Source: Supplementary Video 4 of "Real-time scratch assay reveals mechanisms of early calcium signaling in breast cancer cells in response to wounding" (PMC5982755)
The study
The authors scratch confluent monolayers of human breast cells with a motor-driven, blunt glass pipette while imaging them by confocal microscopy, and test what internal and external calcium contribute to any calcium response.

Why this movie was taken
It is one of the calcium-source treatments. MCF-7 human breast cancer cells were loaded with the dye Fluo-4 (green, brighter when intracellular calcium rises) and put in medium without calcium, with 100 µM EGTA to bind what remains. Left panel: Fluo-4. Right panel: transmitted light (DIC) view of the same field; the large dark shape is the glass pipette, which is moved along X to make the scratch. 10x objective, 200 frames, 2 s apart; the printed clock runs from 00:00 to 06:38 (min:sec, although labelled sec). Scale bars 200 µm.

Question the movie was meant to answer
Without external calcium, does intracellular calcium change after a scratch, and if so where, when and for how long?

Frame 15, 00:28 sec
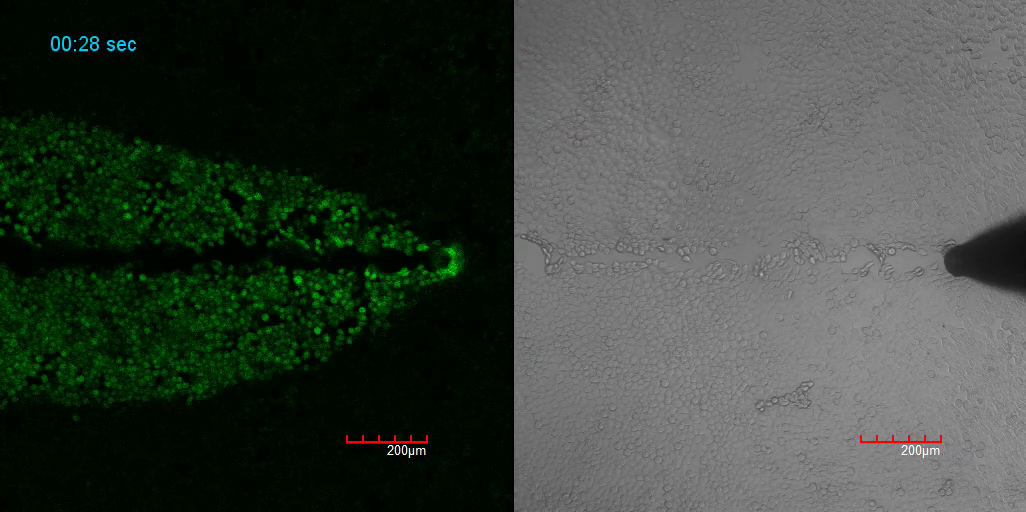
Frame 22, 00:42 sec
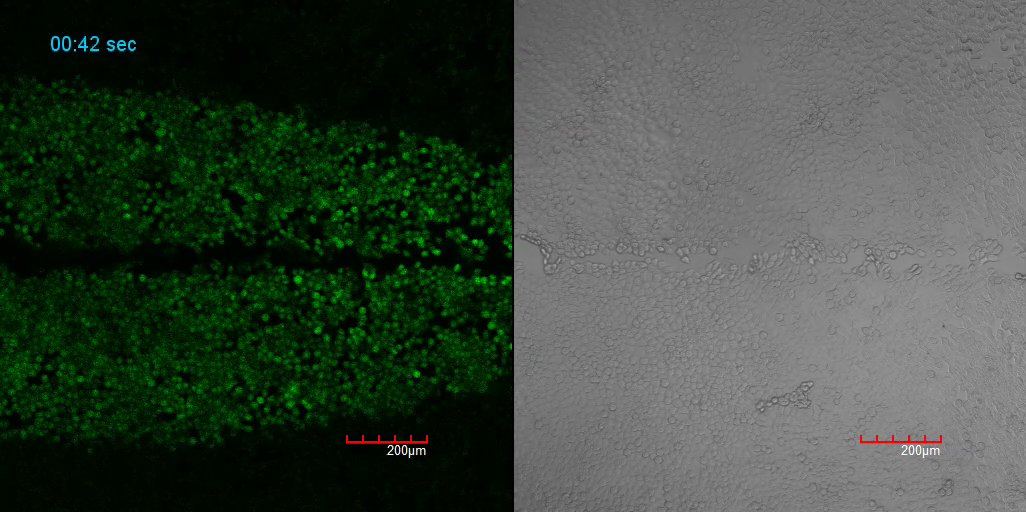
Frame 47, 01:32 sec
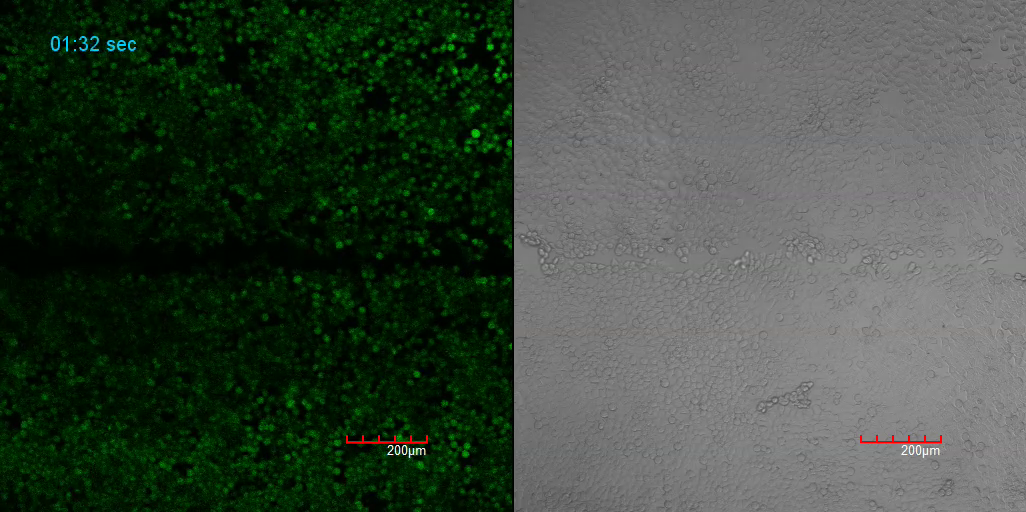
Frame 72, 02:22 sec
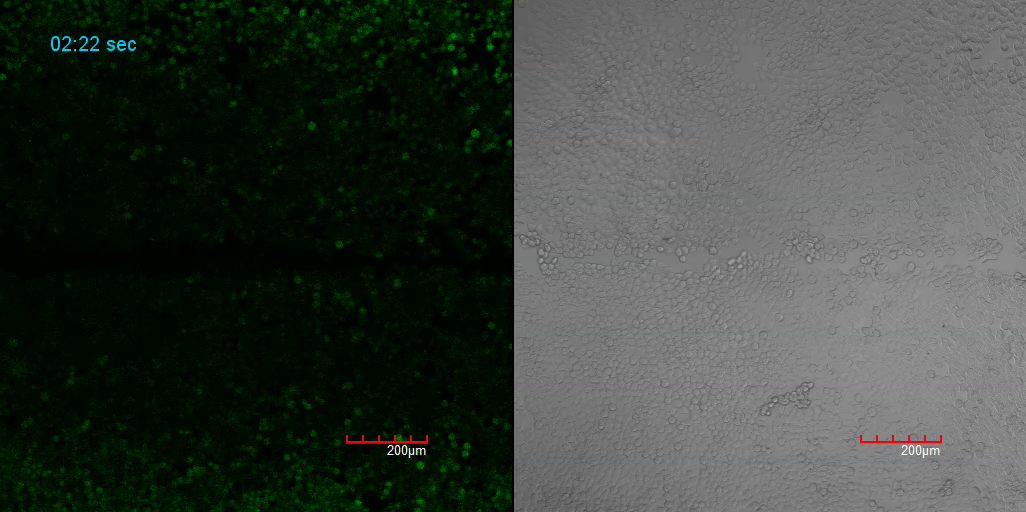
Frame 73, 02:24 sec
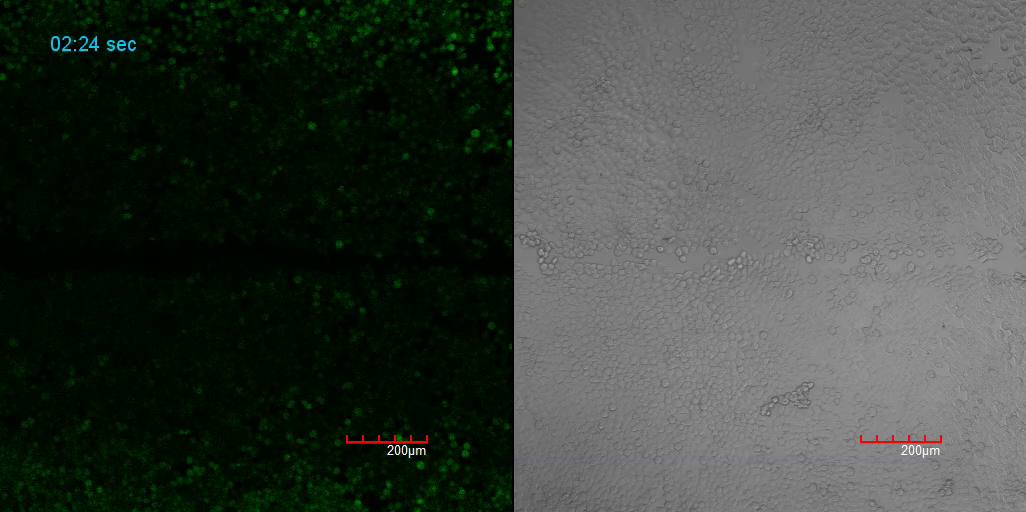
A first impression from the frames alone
Cells shut off first where the messenger should be strongest, so loss of messenger alone is unlikely to end the response. Shown: near-wound cells are already dimming at 00:42 and are dark by about 01:32-01:52, while cells farther out are still being recruited or remain bright. The dark zone then widens outward. Known: a messenger spreading from the wound should normally stay at least as concentrated at the wound as farther out. Inference: near-wound cells go dark while probably still bathed in enough ATP to excite them, so something within the cells ends the transient, such as P2Y2 desensitisation, IP3 receptor inactivation or emptied stores. The notes credit pumps plus dilution of the messenger, but do not draw this contrast. Store exhaustion is especially plausible because EGTA captures exported calcium.

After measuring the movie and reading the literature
Cells nearest the wound switch off first
Without calcium in the medium, cells beside a scratch end their calcium signal after about a minute while cells half a millimetre away are just reaching theirs, which makes fading of a wound-released messenger unlikely as the only off-switch, although the messenger itself was not measured.

What would prove the reader's inference, an ATP reading or a second stimulus near the wound, is not in these files. What can be shown is the order of events.

When MCF-7 cells are scratched in calcium-free medium, a calcium rise sweeps outward for about 600 µm, and it also ends from the wound outward. Within 100 µm of the cut 96% of cells are on at 50 s and 6% at 100 s; at 500-600 µm the figures are 1% and 99%. In the oldest part, near cells are half off at 66 s and cells at 550-600 µm reach half-maximum at 70 s. Switching on after near-wound shut-off is limited to the farthest cells: 68% of pairs at 550-600 µm, 29% at 500-550 µm, none at 400-450 µm. Baseline recovery, no drift and the locking of shut-off to scratch arrival exclude artefact.

Cells seem timed from their own onset. Duration is 54 s near and 74 s far, and 1 of 1,053 near cells fires again. A second calcium-free movie repeats the order and the lengthening. The control movie shares the order, but its responses shorten with distance. Near-first shut-off is therefore seen in 3 of 3 measured movies, and lengthening only in the 2 without calcium.

The paper shows the wave needs ATP and P2Y2. If ATP spreads from the wound and is lost evenly, it is never lower near the wound than far away, and a fixed threshold would turn far cells off first. The opposite is seen, so something inside the cell probably contributes. Faster clearance near the wound or fresh release by distant cells is not excluded. Astrocyte work supports ATP spreading from a proximal source, but not in these cells.

Which brake acts is unresolved. Store emptying fits the flat integrated signal of this movie. Against it, larger responses last longer at a given distance, the integrated signal falls weakly in the second calcium-free movie, and the reader's reason, that EGTA captures exported calcium, is weakened by a final wash in HBSS-Ca2+. The rise on returning calcium is similar at all distances and does not decide.

The source paper plots the order in Fig 5D but, in the text read, discusses reach and persistence only. Self-ending calcium release without external calcium is established knowledge. What is left as new is the per-cell distance measurement, and a lead that external calcium decides whether distance grades the response, resting on one control and two calcium-free movies.

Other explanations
1) Messenger loss alone, uniform spread and loss. FOR: the front slows with distance, as spreading messenger would. AGAINST: predicts outermost-first shut-off and shorter responses farther out; the opposite in 2 of 2 calcium-free movies. Its shortening prediction does fit the control movie, but its order does not. About 0.05.
2) Faster clearance near the wound (ATPases from damaged cells, ecto-ATPase, pipette flow). FOR: would invert the ATP gradient; untested. AGAINST: clearance would have to follow the front outward to keep duration near constant. About 0.12.
3) Relay: distant cells release fresh ATP, more readily in low calcium. FOR: longer reach without calcium; the authors suggest ATP release or gap junctions; the front exponent, 0.70, lies above pure diffusion. AGAINST: the front slows; each cell must still stop by itself or ATP be cleared behind the wave. About 0.15 as a contributor, overlapping with the best explanation.
4) Store emptying in particular. FOR: flat integrated signal in the main movie; no rebound; thapsigargin leaves no spreading wave. After calcium return, cells at all distances rise from about 7 to 10 against 8.2-8.8 before the scratch. AGAINST: that rise is slow and much the same at all distances, and could be recovery from calcium-free medium; amplitude-duration correlation is positive; s007 integrated signal is not flat; Methods describe a final wash in HBSS-Ca2+ after the EGTA washes, so the 'EGTA captures exported calcium' premise is weak.
5) Artefact: baseline recovery, no drift, shut-off locked to onset. Below 0.02.

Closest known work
Nearest, PMC5982755 (source, opened): the order is already plotted in Fig 5D. Left as new: per-cell duration and integrated signal against distance, and the argument about termination.
PMC5640625 (astrocyte waves, opened by passages): sensor cells show ATP released proximally and diffusing outward, apparently continuously. Same: messenger from a proximal source. Differs: astrocytes; no near-first shut-off in the passages read.
PMC4686426 (MCF-10A wound gradients, opened by passages): ATP/P2Y calcium and ERK gradients; no shut-off order in the passages read.
PMC12071985 (same-group P2Y2 follow-up, opened by passages): ATP-evoked calcium; desensitisation mentioned only in passing.
Search abstracts only, not opened: PMC5979391 (P2Y2 desensitised by high ATP), PMC5813502 (ATP transient, with a sustained phase only in external calcium), PMC2857883 (bystander ATP release).

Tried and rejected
Bleaching, drift, repeated frames, saturation. Clock-driven dimming: shut-off shifts with scratch arrival. Single-threshold artefact: trend holds at 30, 50, 70%. Selection of bright cells: unselected rows agree. Second transients: 1 of 1,053 (control 2 of 830). Passive line-source fit: best value at grid edge, qualitative only. Calcium add-back as a test of store emptying: inconclusive. Identity: s006 has no spreading wave and matches Video 5, so the main movie matches Video 4.

